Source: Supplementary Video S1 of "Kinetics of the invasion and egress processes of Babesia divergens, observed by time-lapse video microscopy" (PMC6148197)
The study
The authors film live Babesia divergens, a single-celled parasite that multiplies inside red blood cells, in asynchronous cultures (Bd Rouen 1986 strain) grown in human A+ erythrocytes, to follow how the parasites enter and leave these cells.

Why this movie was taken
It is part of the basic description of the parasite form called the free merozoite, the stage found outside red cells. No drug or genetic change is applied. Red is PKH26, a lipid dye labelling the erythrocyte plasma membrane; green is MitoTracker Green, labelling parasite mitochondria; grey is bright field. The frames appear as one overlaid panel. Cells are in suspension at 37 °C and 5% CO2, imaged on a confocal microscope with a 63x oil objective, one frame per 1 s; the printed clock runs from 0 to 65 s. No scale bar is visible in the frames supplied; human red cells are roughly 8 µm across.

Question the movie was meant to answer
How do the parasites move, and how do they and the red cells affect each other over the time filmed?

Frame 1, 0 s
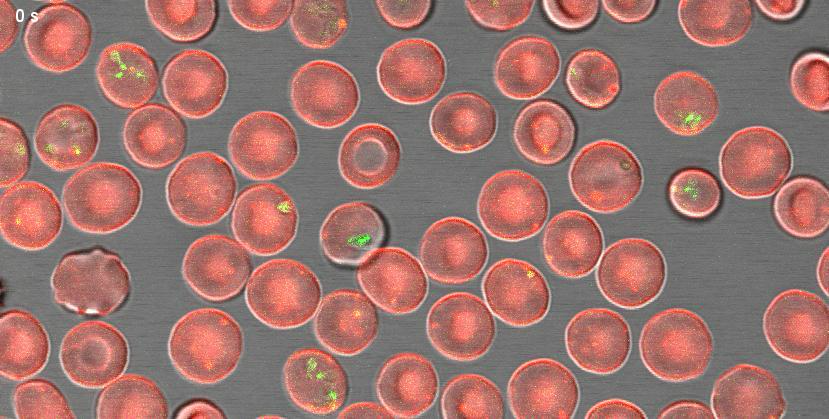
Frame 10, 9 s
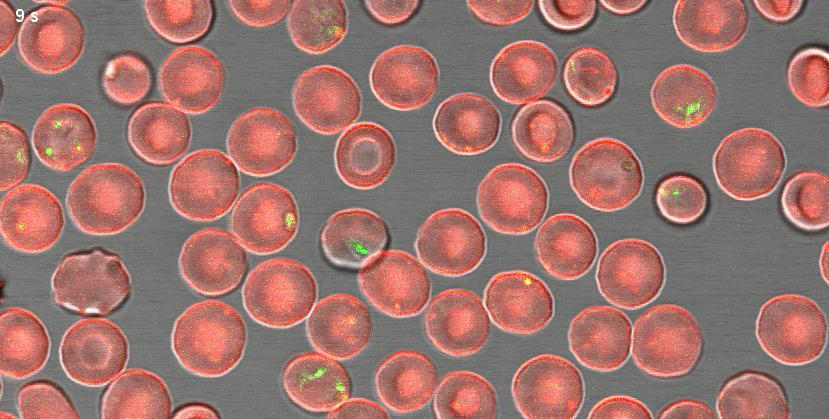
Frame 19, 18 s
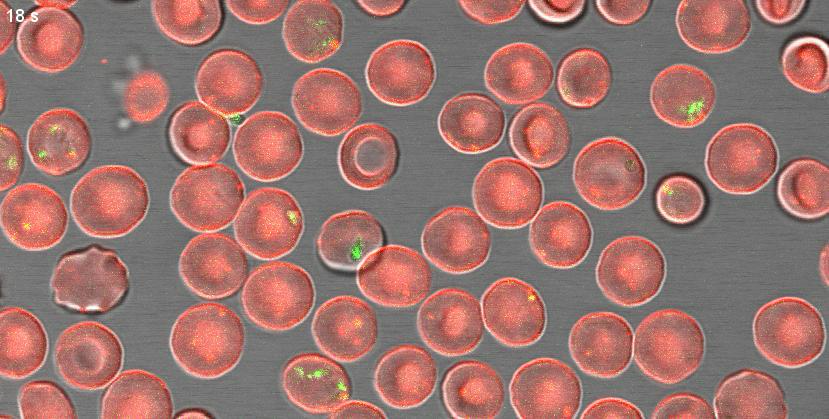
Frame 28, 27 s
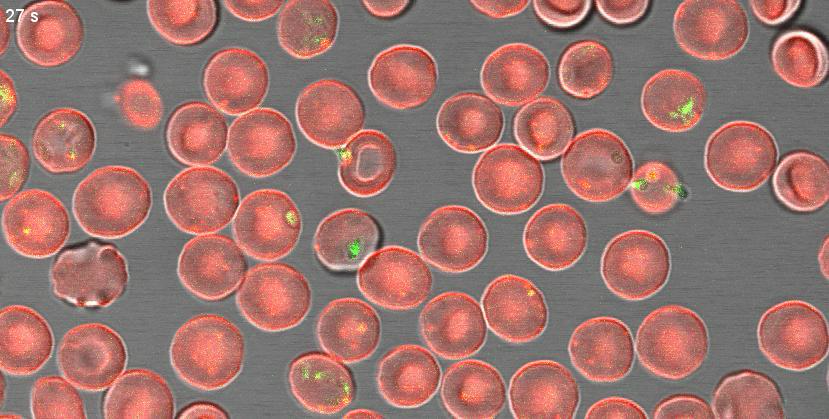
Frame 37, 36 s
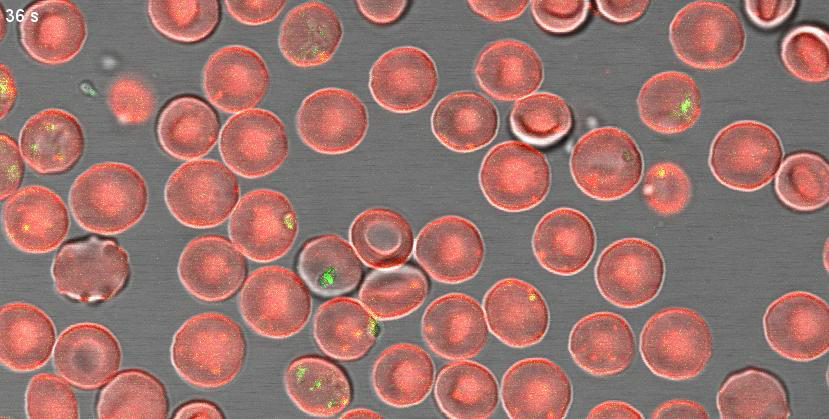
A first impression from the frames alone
Three egress-like events occur within about 22 s in one field, then no further egress is evident. Seen: hosts release parasites, or probably do so, at 10 s, by 27 s and at about 32 s. The third host rounds only about 3 s after merozoites appear outside its neighbour, the second. No further egress is evident from 33 to 65 s, although several multi-patch infected cells remain. Established: the intraerythrocytic cycle lasts hours, so independent events among the dozen or so infected cells visible should rarely cluster like this in an asynchronous culture. Inference: egress may be triggered in cells already primed, by the laser and dye load, by a temperature or gas shift on the stage, or by material released from a lysed host. Choosing a field that already held a rounded cell could also explain much of the excess.

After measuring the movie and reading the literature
Three parasitised red cells burst within seconds
In one film, 3 of roughly 10-20 red blood cells carrying Babesia burst or emptied within about 22 seconds, more than independent timing predicts, but one was already rounded at the start and the clip was chosen for showing an escape, so no common trigger is shown.

What decides this finding cannot be tested here: there are no randomly placed fields, no light-dose series and no lysate experiment. The cause is therefore open.

Babesia divergens leaves a red cell by shrinking it, draining its contents and swimming out. This movie was published to follow one merozoite from one host, yet three hosts, of roughly 10-20 infected cells, collapse. The first shrinks from 66 to 50 px between 6 and 8 s, with parasites outside at 10 s. The second is already small and round at time zero; its bright rim fades from 24 to 28 s and parasites are outside at 27 s. The third shrinks from 59 to 51 px between 29 and 30 s and becomes a ghost; its parasites are seen only as blurred bodies. Nothing similar was seen later by eye; the automated screen gave false hits and lost tracks. Drift, flicker and repeated frames do not explain it.

With a cycle of 8-24 h, independent timing predicts at most about 0.05 egress per clip, so three would be extremely rare. But the field is not random. The first event is the reason for the clip and the second had begun before filming. One unforced event remains, with a chance of about 1-4.5% per clip. As the authors collected 265 egress events, one such clip is unsurprising. Selection with cells of similar age is my leading, inferred explanation. Light, dye or handling acting on ripe cells is a serious untested rival: drugs do force egress in this species, though no event followed in the next 31 s of light (P = 0.065).

Spread between hosts is less likely. The first host cannot have started the second. The second and third are 16.5 um and 3 s apart, which permits a diffusing signal, but an infected cell about 11 um from the second stayed intact.

Of five other movies, one repeats it. In S7 an infected cell touching the first host is indented by escaping merozoites and then drains like that host; the paper's figure stops earlier and the text omits it. Infected neighbours stay intact in S6 and S10. In S12 the neighbour pales but keeps most of its density. S2 is uninformative.

The paper reports the first host only. Six searches found no account of clustered spontaneous egress in Babesia. The decisive test is random fields at several light doses, including bright field alone, with event times tested for clustering.

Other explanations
1. Egress brought forward in ripe cells by the imaging (laser and dye load) or by handling or a stage shift (about 28%). For: the rate is above the cycle average; all cells share the light; drugs acting on PKG and cyclic nucleotides force B. divergens egress, so it can be triggered. Against: no event in the second half although light continues (0 in 31 s; P = 0.065 if the early rate had held, weak, and using up ripe cells would also give it). Untested: no dark or dose control; the dye controls measured growth over 24 h.
2. Local trigger from a ruptured host (about 10%). For: H3 collapses 3 s after H2's merozoites appear, 16.5 um away; in S7 a touching infected cell lyses after being indented by leaving merozoites. Against: H2 was round before H1 burst; a green multi-patch infected cell about 11 um from H2, nearer than H3, stays intact to 65 s; a touched infected neighbour in S6 stays intact to 30 s; neighbours in S10 stay intact to 67 s. The intact cells may have been unripe. Untested: lysate addition, contact alone.
3. Image artefact or non-parasitic lysis (about 2%). Against: parasites leave H1 and H2, and no uninfected cell was seen to burst.

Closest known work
PMC12872469 (opened by keyword passages only; nearest): B. divergens egress by video; egress otherwise occurs asynchronously but is induced by 8-Br-cGMP, BIPPO or H89. Same: egress of this species can be forced. Differs: added drugs; the passages returned do not discuss light or triggering by a neighbour. What is left as new is only the observation of three spontaneous, drug-free events within 22 s in one selected clip, plus the S7 pair.
PMC6148197 (opened, source): same movie and individual egress; no analysis between hosts.
PMC10002801 (abstract only): preprint of the first.
PMC7565898 (title and abstract opening only): B. divergens stages.
PMC1885441 (abstract only): counts malaria release events by footprints.
PMC8379152 (abstract only): B. bovis egress blocked and released with PKG inhibitors.
Six searches found no report of clustered spontaneous Babesia egress.

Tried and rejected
A first tracking run used wrong seed positions and was discarded, then rerun. H1-to-H2 causation was rejected because H2 was round at 0 s. S12 looked by eye like a second egress, but the neighbour kept its optical density (interior -20 to about -15 to -18, rim SD about 36 to 25-30) while the true host went from -14 to about -1 and from 30 to 19 and then 6-11; not counted. A third S7 cell, entered or deformed by parasites, paled inside (-6.7 to about -2) but kept its rim (11 to 10); not counted. The S7 neighbour's track is lost between about 33 and 67 s, so its lysis time (about 45-50 s) is visual. Uninfected S7 cells also drifted in diameter and contrast, one strongly because of tracking loss or tilt, so only the large joint fall in interior and rim contrast was used. Infected-cell number was not segmented. Light dose cannot be tested from these files.

